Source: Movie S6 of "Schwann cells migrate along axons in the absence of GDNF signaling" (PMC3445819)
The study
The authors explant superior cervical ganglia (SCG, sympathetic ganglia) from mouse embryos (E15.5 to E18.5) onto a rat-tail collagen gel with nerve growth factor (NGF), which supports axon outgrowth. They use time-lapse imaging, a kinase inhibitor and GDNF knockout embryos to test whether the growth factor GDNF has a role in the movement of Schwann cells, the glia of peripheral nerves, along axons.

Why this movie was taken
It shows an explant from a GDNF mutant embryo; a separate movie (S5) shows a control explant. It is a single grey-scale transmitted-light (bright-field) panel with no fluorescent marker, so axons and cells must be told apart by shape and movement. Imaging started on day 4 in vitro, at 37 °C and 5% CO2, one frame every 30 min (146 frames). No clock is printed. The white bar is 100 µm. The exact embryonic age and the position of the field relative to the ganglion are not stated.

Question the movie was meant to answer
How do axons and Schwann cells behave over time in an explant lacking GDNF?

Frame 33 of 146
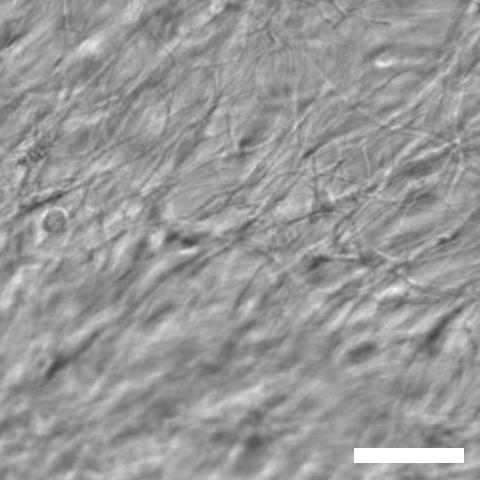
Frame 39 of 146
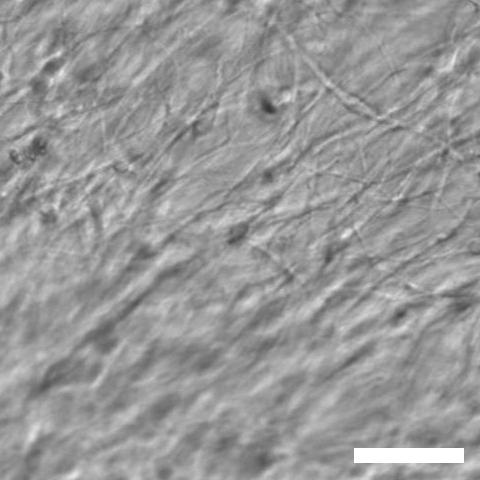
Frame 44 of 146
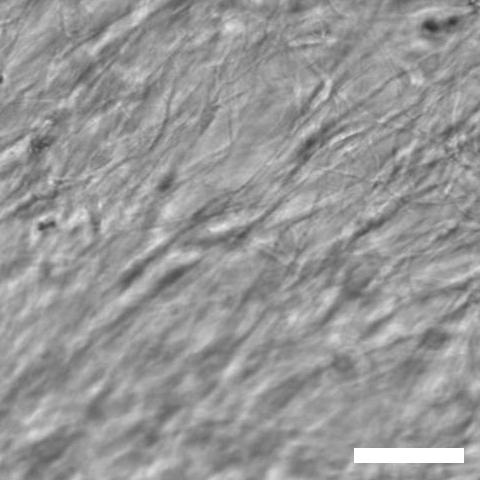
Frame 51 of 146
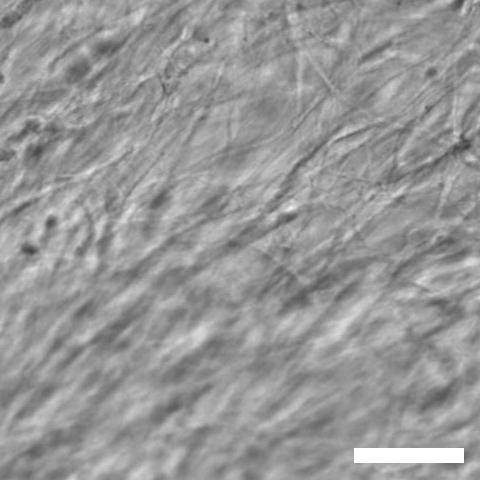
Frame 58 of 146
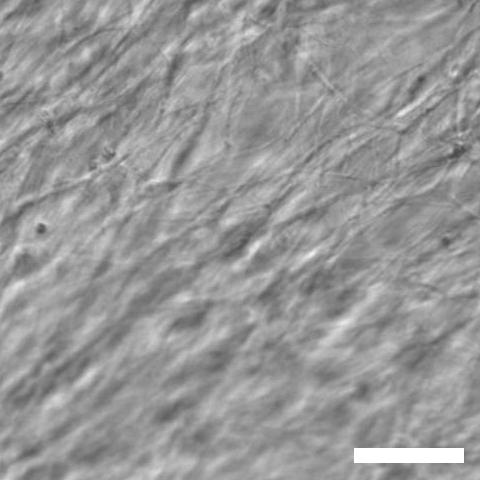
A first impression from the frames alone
A cell stays round for at least 2 h, splits evenly, and leaves dense bodies that never spread. Seen: a smooth sphere about 20 µm wide is present from about frame 30 to 34. The notes record two similar bodies at frame 35, and small dense bodies then stay at the site for hours. Elsewhere in this movie a sphere gives a pair within about half an hour to an hour, and those products respread or vanish without a remnant. Inference: this may be a delayed mitosis whose products die, rather than ordinary apoptosis or ordinary division. If common, such failed divisions would be a cost of growth that motility assays miss. One event cannot link it to loss of GDNF.

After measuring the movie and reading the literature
Long-round cell splits, leaving dense remains
In one explant lacking GDNF, one cell beside the nerve fibres stayed round for at least two hours, became two unequal-looking bodies, and dense shrinking remains lay at that spot for hours; this fits a slow division followed by death, but neither division nor death was tested with a marker.

Schwann cells multiply as they spread along growing axons, and some die. The first reader picked out one cell in a GDNF-mutant explant that seemed to divide slowly and leave dead daughters. What decides that reading, a chromatin, caspase or glial marker, does not exist here, so mitosis, death and cell type are untested. 

What is seen is one event. No sphere is visible at frames 28-29; a smooth one 19-22 um wide occupies 30-34, so it was round for at least 2 h and less than 3 h. It is the only one of 8 round cells reviewed in S6 to last five frames; six last one and one lasts two, and 5 of those 7 give a clear pair. The eight are not a census. 

Two details fail. The bodies at 35 measure 176 and 105 um2, so an even split is not shown. The lower body is lost at 36, and the object is pale and angular at 37-38 and faint at 39, so 'never spread' is too strong and continuity is inferred. From 40 to 49 one dark body lies there; two are seen at 50, they separate and shrink, and a speck lasts to about 71. 

I favour a slow mitosis followed by condensation and death of one or both products, at about 50%. The smooth outline and abrupt pairing resemble neighbouring divisions, and a death-like cell in S3 became granular soon after rounding, though that is one cell. Primary apoptosis is the main rival (about 30%). Product area over sphere area, 0.74, lies inside the 0.42-1.92 spread of ordinary pairs, many poorly contoured, so that test decides nothing. Departing daughters with unrelated debris remain possible (about 18%): control S5 holds a dense body with no sphere seen before it. 

The full sequence repeats in 0 of 4 other movies opened, two of which were only lightly screened. Control S5 has a partial repeat: a cell round for three frames, then a smaller round body, without a condensed remnant. Nothing ties the event to GDNF. 

The source paper cites S6 only for normal growth and migration; Figures 3, 4 and 6 show mitosis counts, nuclear debris and migration, not this cell. The nearest paper opened, PMC3241675, measures proliferation and apoptosis separately in the same assay. Death after long mitosis is known elsewhere. What is left is one plausible, unproven example of a known kind.

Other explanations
1) Primary apoptosis: the cell rounds and breaks into apoptotic bodies. About 30%. For: unequal fragments, later re-splitting and shrinkage, total area 0.74 of the sphere. Against: smooth unblebbed outline for >=2 h. The area ratio does not decide: ordinary pairs gave 1.33, 0.42, 1.92, 0.48, 0.83 and 0.62, with several failed contours, so 0.74 lies inside their range. The small/large ratio of 0.57 also lies inside their range (0.33-0.97).
2) Slow or ordinary division with daughters leaving, and unrelated debris at the site. About 18%. For: loss of the lower body at 36, angular cell at 38, faint object at 39, debris elsewhere in S6 and a dense body in control S5 without a seen sphere. Against: an object near the site in every frame 36-49.
3) Focus or compression artefact: about 2%; the structures persist over many frames.
GDNF loss as cause: not testable from one event in one explant; control S5 has a partly similar long-round cell.

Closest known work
Nearest opened: PMC3241675 (passages), same lab and same SCG explant assay, with Schwann-cell proliferation (BrdU, pHH3), apoptosis (TUNEL vesicles) and time-lapse. Same: setting and both processes. Different: the passages read follow no single division to daughter death and give no mitotic duration; its movies were not seen. PMC3445819 (source, opened): population mitosis and nuclear debris only. PMC10447433 (opened, abstract passage only): Arglu1 loss in mouse cortex gives prolonged mitosis, p53 rise and apoptosis; different cells and cause. PMC12316910, PMC6120658, PMC4868679 (search abstracts only; not opened): long mitosis linked to arrest or death in cultured cells. Left as new: at most one unmarked, undrugged example in a sympathetic explant.

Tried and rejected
A radial-symmetry score gave 46,232 maxima and mixed texture with cells. Template matching was non-specific. A first ring detector returned no output; the second recovered the event but was not specific. The product/sphere area test was inconclusive: contours failed on low-contrast daughters and on all S3 cells. S3/S4 detection caught scale bars and texture, so it is not evidence of absence. No mutant-versus-control rate was calculated, since no detector was reliable enough. Searches for Schwann-cell daughter death after long mitosis found no direct match.

